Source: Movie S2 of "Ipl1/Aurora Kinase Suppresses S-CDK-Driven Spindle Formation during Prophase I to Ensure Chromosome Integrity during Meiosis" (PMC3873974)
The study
The authors deplete or inhibit the Aurora kinase Ipl1 in meiotic yeast (SK1 background, 30°C) and follow chromosome structure, spindle pole bodies (SPBs) and spindles.

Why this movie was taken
It follows one live cell of the meiotic depletion mutant (ipl1-mn, also written ipl1-md); a wild-type cell was filmed for comparison. Zip1-GFP marks the synaptonemal complex, the structure between paired chromosomes; it can appear as lines or as diffuse signal. Cnm67-mCherry marks SPBs as spots. Pds1-tdTomato (securin) gives confluent staining, and its degradation marks anaphase I onset. Top left (W=594): red-channel signal, apparently Cnm67 and Pds1 together. Top right (W=523): Zip1-GFP. Bottom right: merge, Zip1 green, red channel magenta. Bottom left: empty except for the scale bar, 2 µm. Images are maximum intensity projections. The printed clock runs from 0 to 2 h 30 min over 51 frames, so about 3 min apart.

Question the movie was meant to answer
How do the Zip1, SPB and Pds1 signals change in a cell depleted of Ipl1, and how are any changes timed relative to one another?

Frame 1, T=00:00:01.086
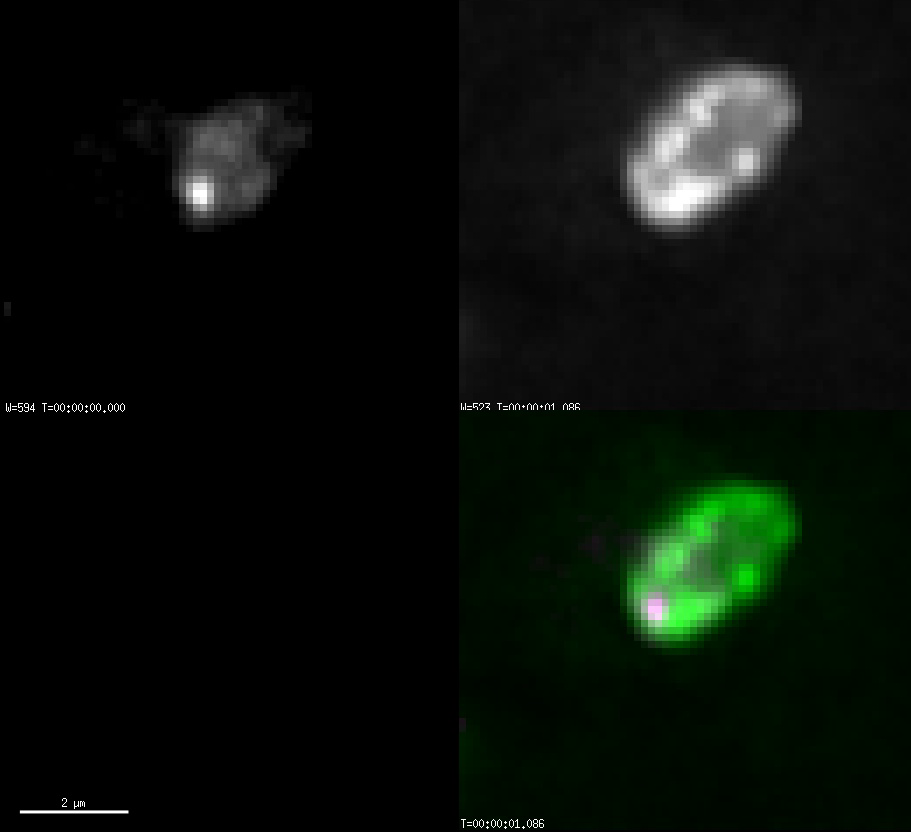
This yeast cell is in meiotic prophase I, most likely pachytene, with its homologous chromosomes still held together by synaptonemal complex. Zip1 forms the transverse filaments that join paired axes. Here it is concentrated in thick, partly line-like tracts around the edge of a nucleus roughly 3.5 µm long, with a particularly strong patch near the SPB. That patch could be several complexes overlapping in the projection or a Zip1 aggregate.

Cnm67, an outer-plaque SPB protein, gives one spot at the nuclear edge. In other work, SPBs duplicate before prophase and stay side by side, so the spot may hold two unseparated SPBs. It could equally be one SPB whose partner lies outside the imaged depth: the red signal is almost absent from the far third of the nucleus. The fainter haze near the spot fits Pds1, which restrains separase, so cohesin cleavage and anaphase I should still be blocked.

Normally, Ndt80 and Polo kinase Cdc5 trigger complex disassembly, M-CDK promotes SPB separation (PMC10550323), and APC/C later destroys Pds1. Earlier studies implicate Ipl1, with Cdc5, in pachytene exit and complex destruction (PMC7029635). This cell, depleted of Ipl1, tests whether the steps keep their usual order and spacing. A single frame cannot yet reveal a defect.

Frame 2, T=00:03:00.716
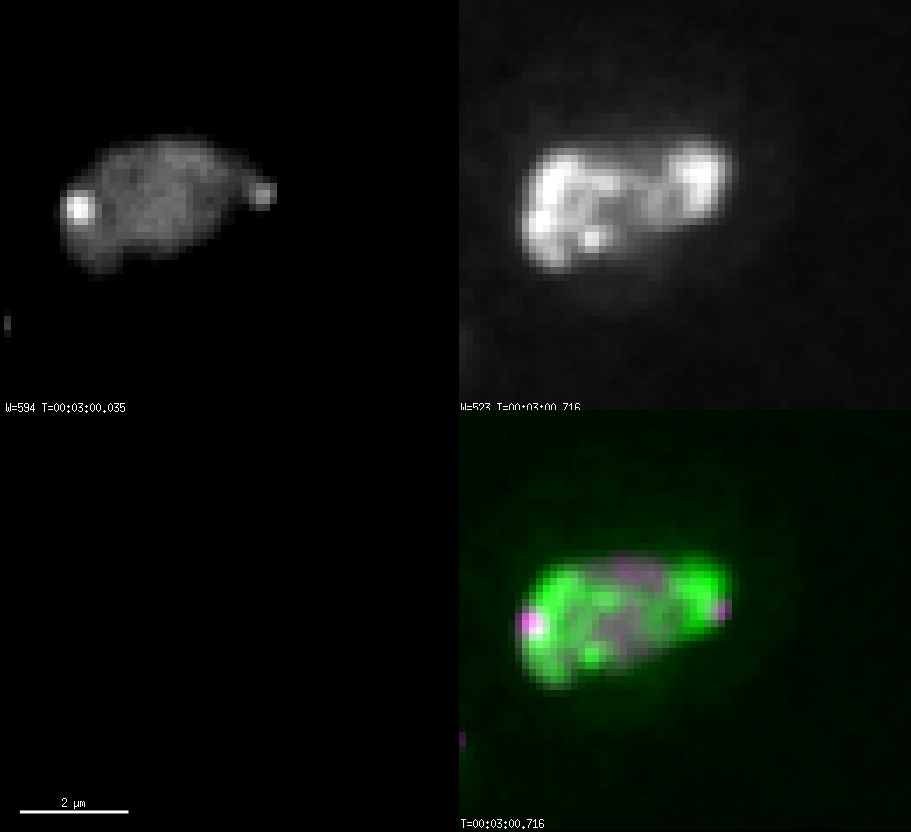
The cell has separated SPBs while its synaptonemal complex is still assembled. Where one Cnm67 spot was seen, two now lie at opposite ends of the nucleus, about 3.4 µm apart. Zip1 remains in bright tracts, now concentrated beside each SPB with a weaker middle, rather than dispersing. Pds1 occupies most of the nucleus but thins toward the dimmer SPB, where Zip1 is strong; its presence means this is not anaphase I.

Motors acting on antiparallel microtubules, probably kinesin-5, would drive such separation, implying a bipolar spindle, though no microtubules are labelled. If kinetochores are already attached, that spindle could be pulling still-synapsed chromosomes toward the poles; nuclear rotation could also explain some of the rearrangement. Other work implicates Ipl1 in restraining CDK-driven spindle formation during prophase, so its depletion could release separation early.

The separation may be older than it looks. The first spot is no dimmer than at 0 min, although losing a partner should have dimmed it, and Pds1 looks much stronger than 3 min ago, as if the earlier stack had missed part of the nucleus. The second SPB could therefore have been hidden then. It is the dimmer one now, from younger mCherry or imperfect focus.

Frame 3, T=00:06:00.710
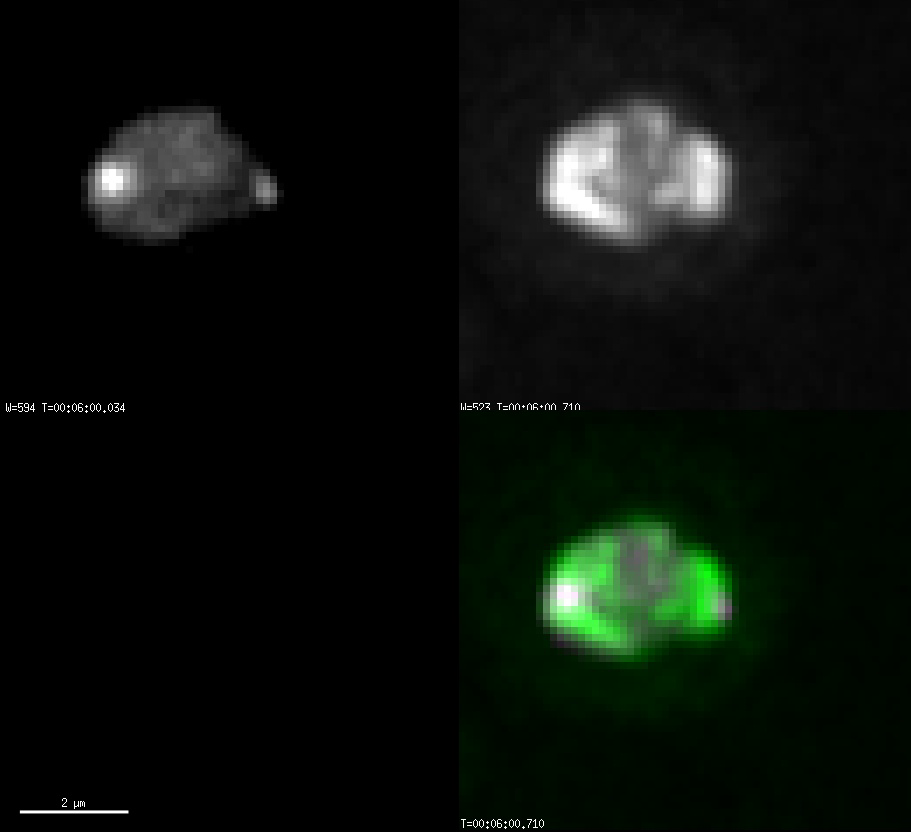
The cell keeps its SPBs apart while Zip1 stays assembled, so the separation was not a one-frame artefact. Both Cnm67 spots are still at opposite ends of the nucleus, but their projected distance has fallen from about 3.4 to 2.8 µm. A bipolar spindle might have shortened, but one tilting out of the focal plane would look the same in a projection, so this is not evidence of collapse.

Zip1 has rearranged without dispersing. A thick band curves along the nuclear edge from the brighter SPB, a compact block lies beside the dimmer one, and the middle remains weaker. The persistent polar bias fits kinetochores drawing synapsed chromosomes toward the SPBs, though this remains a guess. The nucleus has also become shorter and more domed. In other work, actin pulling on telomeres moves prophase chromosomes and distorts the nucleus, which could contribute.

Pds1 persists through most of the nucleus, so anaphase I has not begun. It stays weakest in the lobe by the dimmer SPB, where the Zip1 block lies.

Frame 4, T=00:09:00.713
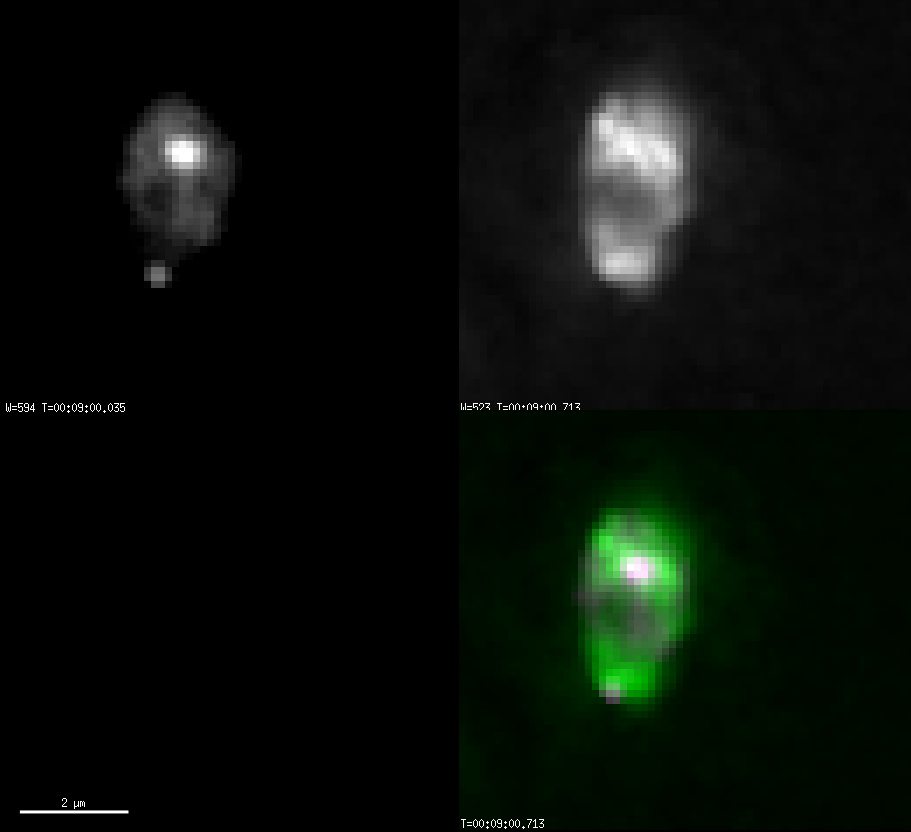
The whole nucleus, with its separated SPBs, has swung about a quarter turn within the cell, and synaptonemal complex persists around both poles. Zip1 forms a band across the brighter SPB and a block beside the dimmer one, with the middle still weak. Because this polar bias travelled with the SPBs, it looks like a lasting nuclear arrangement; kinetochore pulling remains the likely but unproven cause. Cytoplasmic microtubules from the SPBs or actin-driven telomere movement could turn the nucleus.

The projected SPB distance falls again, to about 2.3 µm, but the brighter SPB now overlies the nuclear interior rather than its rim, so the axis has probably tilted out of plane.

Pds1 persists, so anaphase I has not begun. It is again weak around the dimmer SPB, where Zip1 is strong. That lobe might be nucleolar, or its Zip1 block a polycomplex, a Zip1 assembly off chromosomes.

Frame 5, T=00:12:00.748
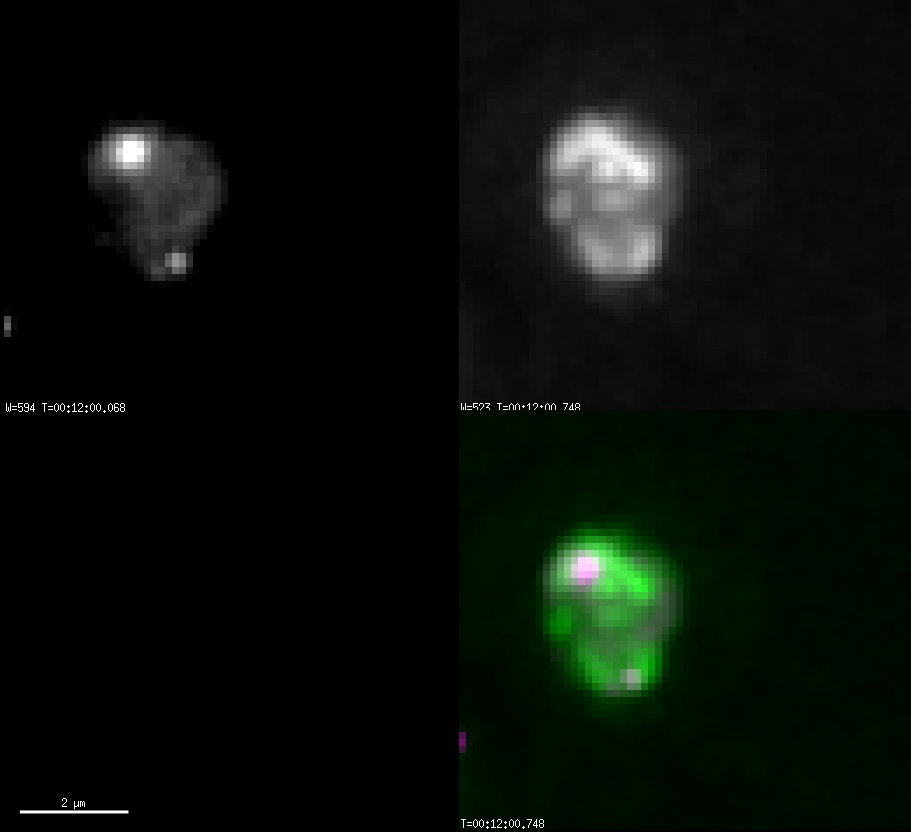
The SPBs stay separated and the synaptonemal complex stays assembled, while the chromosomes keep shifting inside a turning nucleus. The SPB axis has rotated by roughly 35° in projection, but the Cnm67 spots remain about 2.2 µm apart. The brighter SPB is back near the nuclear rim without the distance recovering, so tilt alone now explains the earlier shortening less well. The nucleus also looks shorter and broader, so a modestly shorter spindle in a rounder nucleus is possible, though depth is not visible.

Zip1 still arches past the brighter SPB, but the block at the dimmer one has opened into a curved tract, with separate patches in the middle and on one flank. That weakens the polycomplex idea and the claim of a fixed polar arrangement. Mobile, still-synapsed chromosomes fit better, perhaps pulled by telomere or kinetochore attachments.

Pds1 persists and now reaches the dimmer SPB; its weak region lies along the flank, so that lobe was not tied to this pole. Anaphase I has not begun.

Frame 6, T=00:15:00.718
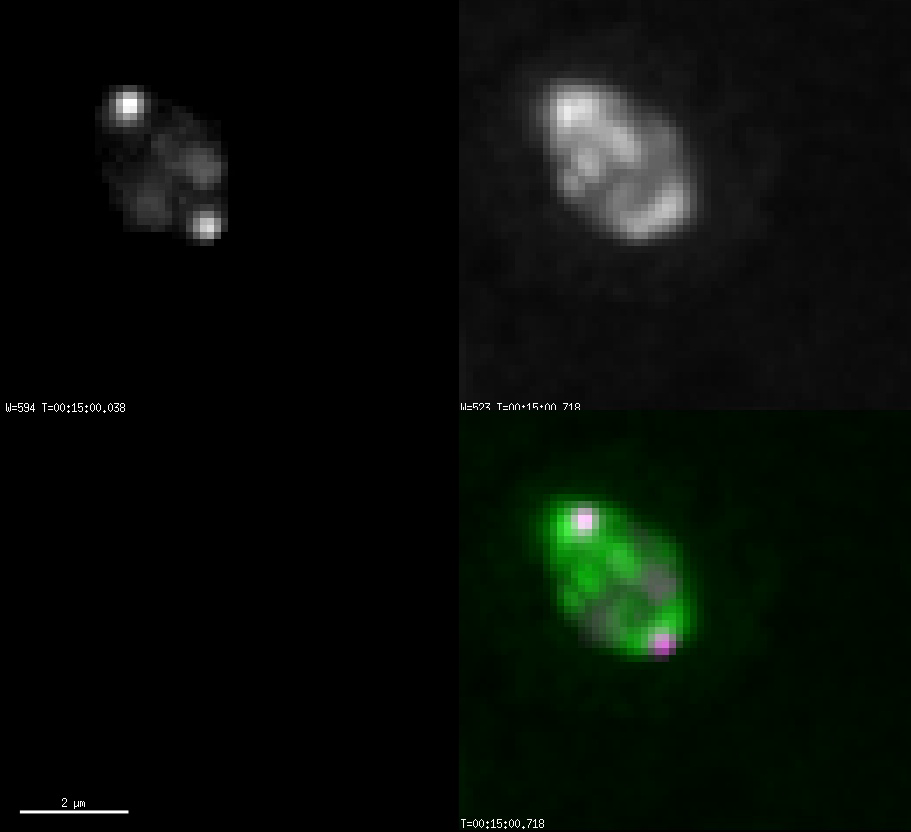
The nucleus has stretched along its SPB axis again while its synaptonemal complex stays assembled. The Cnm67 spots, now at the two nuclear tips, have moved from about 2.2 to 2.7 µm apart in projection, and the axis has turned only about 10°. An elastic bipolar spindle pushing on the envelope would explain this, as would the axis swinging back toward the image plane. The recovery argues against the lasting spindle shortening considered earlier.

Zip1 is again thick around both SPBs, with a strand running inward from one pole and a curved tract embracing the other, so the polar bias recurs even as the chromosomes move. That fits kinetochore-linked pulling on synapsed chromosomes, still a guess.

The second SPB is now nearly as bright as the first, too fast for mCherry maturation; focus is a likelier reason for its earlier dimness.

Pds1 looks fainter and lies mainly in two patches on opposite flanks, where Zip1 is weak. One frame cannot show degradation, and its persistence argues against anaphase I.

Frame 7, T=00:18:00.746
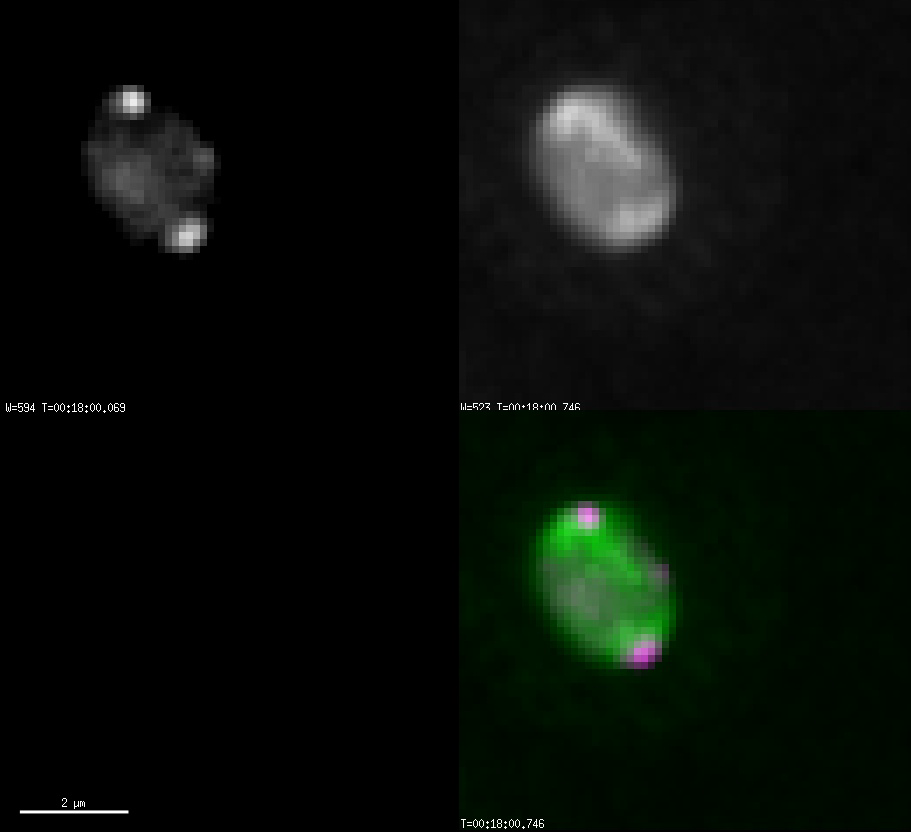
The synaptonemal complex still caps both poles of the spindle, although its finer strands have blurred. Zip1 keeps a band running from one SPB along the flank and a cap by the other, while a smooth, intermediate signal fills the interior, including the flank where Pds1 is strongest. Zip1 starting to leave chromosome axes would look like this, and total nuclear Zip1 is down by roughly a quarter to a third since the start. Chromosome movement during exposure or a focus change could equally smooth the strands, and the remaining caps argue against outright disassembly.

The SPBs hold at about 2.7 µm, with the axis turned only another 10° or so, which suggests a spindle of steady length. In this Ipl1-depleted cell, polar caps of assembled Zip1 have now coexisted with separated SPBs for at least 15 min, the reverse of the usual order.

Pds1 again spreads across much of the nucleus, so its patchiness in the last frame was not the start of irreversible degradation, and anaphase I remains blocked.

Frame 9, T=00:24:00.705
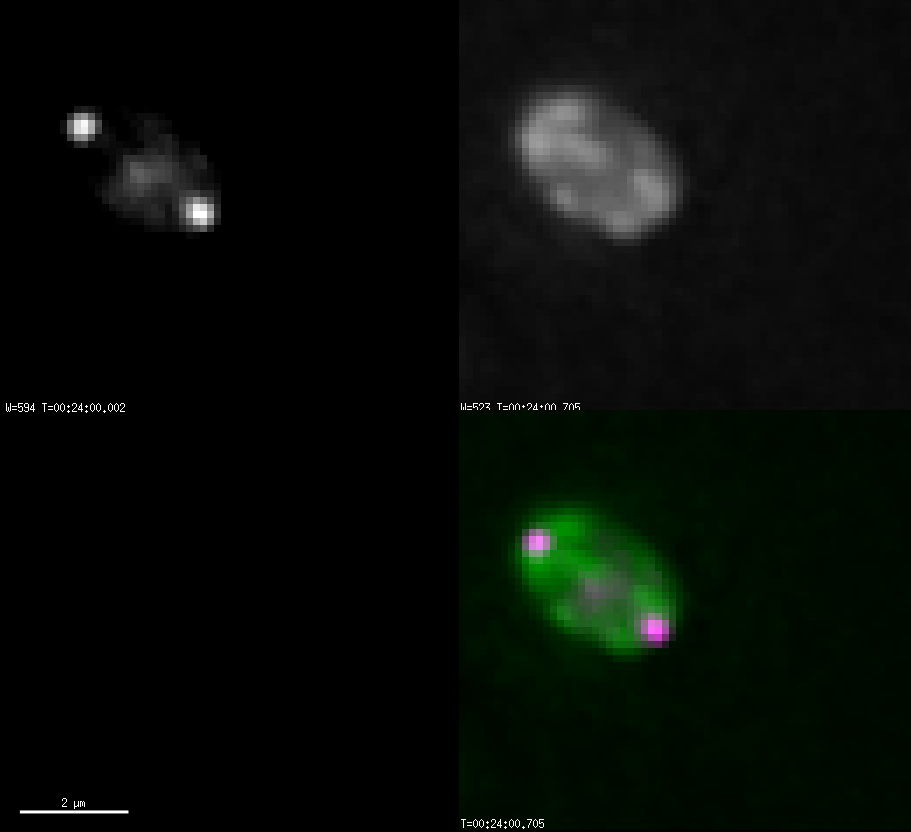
The synaptonemal complex is still at least partly assembled. Zip1 tracts are distinct at both poles at 21 min, and at 24 min a curved one surrounds one SPB with an arm reaching inward while patches lie around the other. The smoothing at 18 min therefore came mostly from movement or focus. The tracts are dimmer than before over a diffuse background, and total nuclear Zip1 has fallen by more than 40% since the start, so gradual loss is probably under way, though photobleaching would add to it.

The SPBs stay about 2.7 µm apart while their axis turns roughly 30°, mostly in the first 3 min. A steady length during rotation fits a stable bipolar spindle turning with the nucleus. SPB separation has now coexisted with assembled complex for about 21 min in this Ipl1-depleted cell.

Pds1 has contracted to a central patch reaching one SPB and is scarcely detectable around the other, where Zip1 is strong. Its haze is about half what it was at 18 min, from bleaching, redistribution or partial loss, and without spindle elongation there is no sign of anaphase I.

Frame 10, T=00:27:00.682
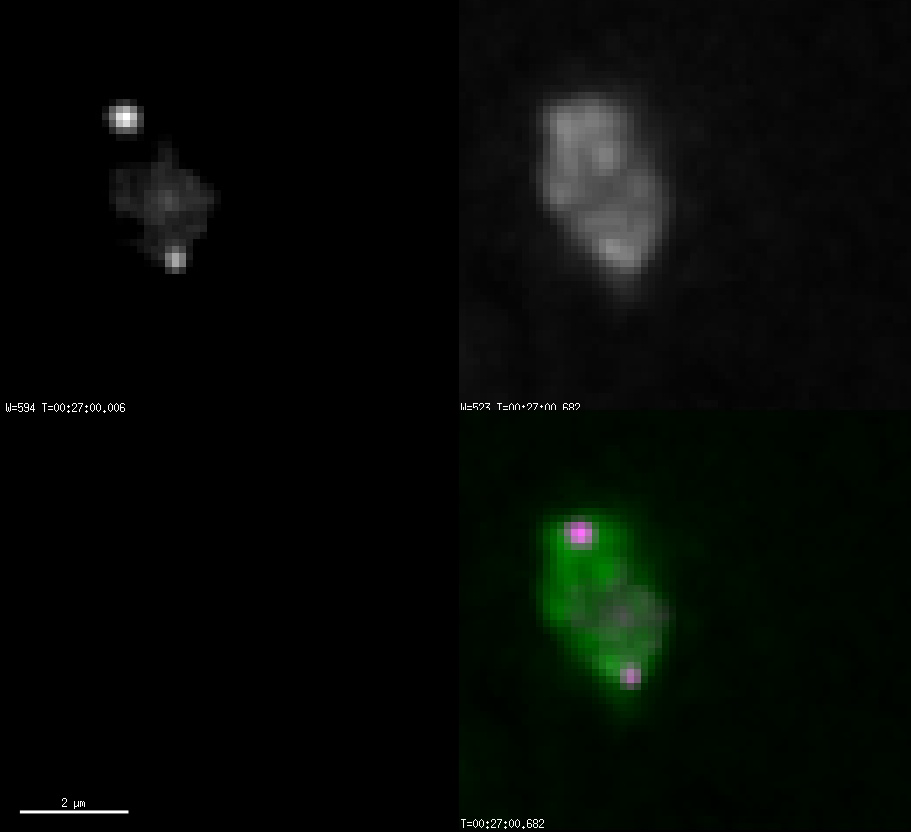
The nucleus keeps turning with its separated SPBs, and synaptonemal complex is still partly assembled. The SPB axis has swung about 35° in 3 min, yet the Cnm67 spots remain about 2.8 µm apart, supporting a stable bipolar spindle that rotates with the nucleus. One spot has dimmed again, most likely from focus.

Zip1 tracts are less distinct: a band runs along one flank from the brighter SPB, with a small internal focus and a patch beside the dimmer SPB, over a stronger-looking diffuse background. Gradual Zip1 release could explain this, but similar smoothing at 18 min reversed and fast rotation can blur strands. A faint Zip1 tail extends past the dimmer SPB, perhaps a nuclear protrusion drawn out by moving chromosomes.

Pds1 lies in the half of the nucleus nearer the dimmer SPB and stays scarce around the other pole. Its haze keeps weakening, to roughly a third of its level at 18 min, while the brighter SPB holds its brightness. Bleaching of the Pds1 label or partial turnover could cause this. Pds1 is still present and the spindle has not elongated, so anaphase I has not begun.

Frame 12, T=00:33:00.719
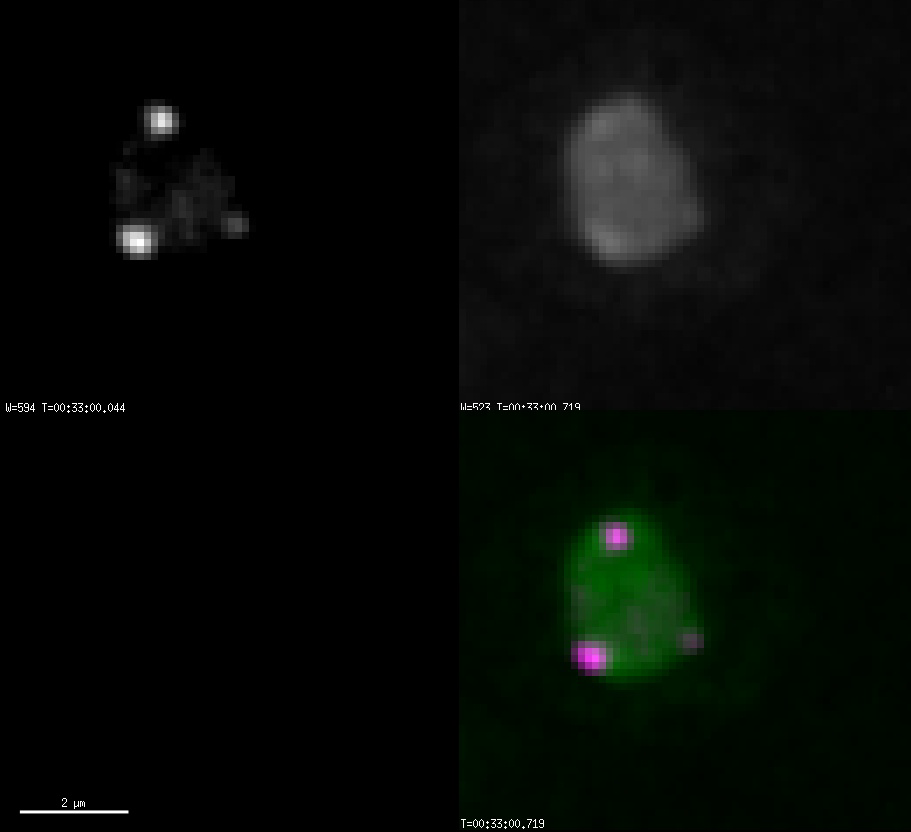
The synaptonemal complex now appears to be coming apart, about 30 min after the SPBs separated and with Pds1 still present. At 30 min, Zip1 still formed a band near one SPB and another along the flank. By 33 min, those tracts have given way to a nearly even signal across the nucleus, with only faint rims near two Cnm67 spots. Zip1 leaving chromosome axes for the nucleoplasm would produce this, probably through Cdc5-driven disassembly. It is the most complete smoothing so far, but the reversal at 18 min means it must persist.

A dim third red-channel spot appears at a nuclear corner, 1.8 µm from the nearer bright SPB. It could be one moving SPB caught twice in the projected stack, a Pds1 focus, or an extra Cnm67 focus; one frame cannot decide. The bright pair shortens from 2.8 to 2.3 µm, probably through tilt or changed nuclear shape.

Pds1 is faint and patchy but detectable, so there is no sign of anaphase I.

